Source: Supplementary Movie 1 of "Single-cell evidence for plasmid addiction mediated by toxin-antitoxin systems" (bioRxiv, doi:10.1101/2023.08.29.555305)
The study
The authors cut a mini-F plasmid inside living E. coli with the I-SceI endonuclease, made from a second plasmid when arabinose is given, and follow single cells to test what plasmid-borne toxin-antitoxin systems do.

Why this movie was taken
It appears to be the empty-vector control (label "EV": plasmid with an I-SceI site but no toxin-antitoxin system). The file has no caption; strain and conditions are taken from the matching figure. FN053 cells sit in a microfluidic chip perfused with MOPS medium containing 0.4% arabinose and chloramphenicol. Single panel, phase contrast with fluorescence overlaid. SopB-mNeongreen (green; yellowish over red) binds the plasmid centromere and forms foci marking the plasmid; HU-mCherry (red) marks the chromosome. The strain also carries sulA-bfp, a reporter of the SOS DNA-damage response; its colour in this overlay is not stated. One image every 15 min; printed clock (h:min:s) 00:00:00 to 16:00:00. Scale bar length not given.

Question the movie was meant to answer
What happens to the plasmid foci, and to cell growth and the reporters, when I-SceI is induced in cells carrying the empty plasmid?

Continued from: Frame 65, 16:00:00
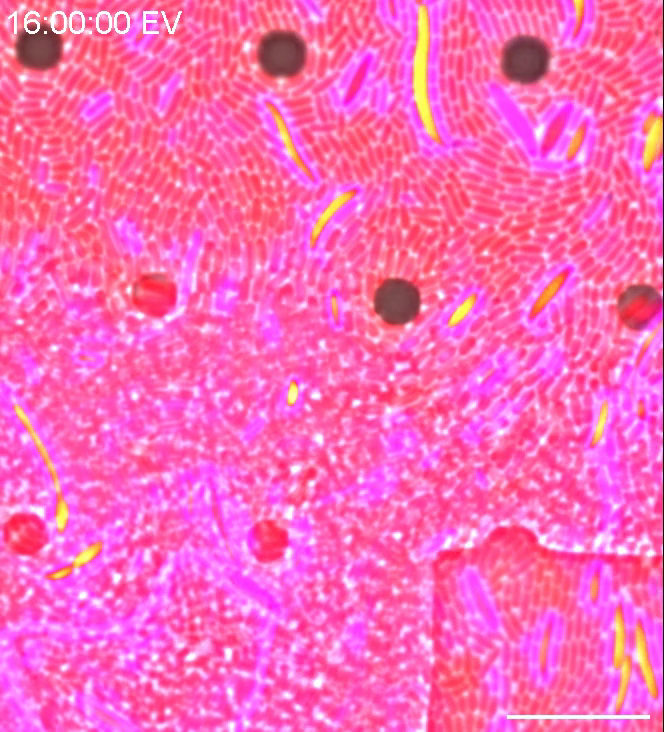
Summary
Mini-F is kept at a few copies per E. coli cell, and its Sop system normally distributes them to daughters. At 00:00 nearly every rod carries two to four SopB-mNeongreen foci over HU-mCherry-marked nucleoids. After I-SceI induction, foci vanish cell by cell from 00:15 to 00:30 onward; about two thirds are gone by 00:45, and the last go by 02:45, probably because all copies are cut and degraded. Diffuse SopB signal brightens in some cells, then fades.

The plasmid-free cells stay mostly short and keep dividing, with the larger groups doubling about every 60 to 75 min between 02:00 and 04:00. They form a continuous layer whose summed elongation drives a fast front at 07:30. From 09:15 crowding probably forces overlapping layers, and cells squeeze beneath the block and pillars by 10:15. Movement stalls from about 13:45, resumes in a burst from 14:30 to 15:15, then almost stops.

A minority shows probable sulA-bfp signal, faintly from about 01:00 and strongly from 01:45. Some become filaments, clearly by 06:00, as expected if SulA blocks FtsZ.

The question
Cutting the empty plasmid is followed by rapid, lasting loss of SopB foci, while growth and division continue. The frames from 00:00 to 02:45 show the loss, and those at 06:00 and 07:30 show a dense, focus-free, mostly short-celled population with nucleoids still marked. This part is answered clearly, although focus loss is indirect evidence for loss of the DNA.

The SOS answer is partial. The reporter's display colour is inferred, but the companion movie of the ccdAB plasmid supports the reading: about nine tenths of the cell area carries the same tint there at 04:00, against about one sixth here, if both use the same display settings. Loss of the empty plasmid is therefore not followed by general SOS. Many cells here light up hours after losing their foci, so cutting cannot be assigned as the cause without a plasmid lacking the I-SceI site. After 09:15, overlap hides division and death.

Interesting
SOS appears late and unequally. The first long filament descends from a lineage that had been focus-free and unlit for about three hours. One daughter of the first SOS cell instead stops growing and loses its reporter, and is probably dying; other cells become very bright but lengthen slowly. In other work high SulA can lead to lysis [PMC8123628], but no lysis is visible here. Sporadic chromosomal damage, off-target cutting or light stress could be responsible. I am confident of the pattern, not the cause. Lineage tracking with a Gam-GFP break marker, a site-less plasmid and reduced illumination would separate these.

Some cells glow diffusely after losing their foci, then fade over one to one and a half hours. SopB is probably released from lost centromere DNA and diluted; if its gene is on mini-F, synthesis would also stop. I am moderately confident. Quantifying total SopB per cell, with a second marker on the plasmid, would test this.

The crowded layer behaves like a pressurised material: it invades beneath structures, flows, stalls, slips suddenly and stalls again, and one middle pillar clears as neighbouring cells spread out. Growth probably lifts the roof, but jamming and nutrient limitation are harder to separate. Confidence is moderate for lifting and low for the cause of arrest; chamber-height measurements and varied flow would help.

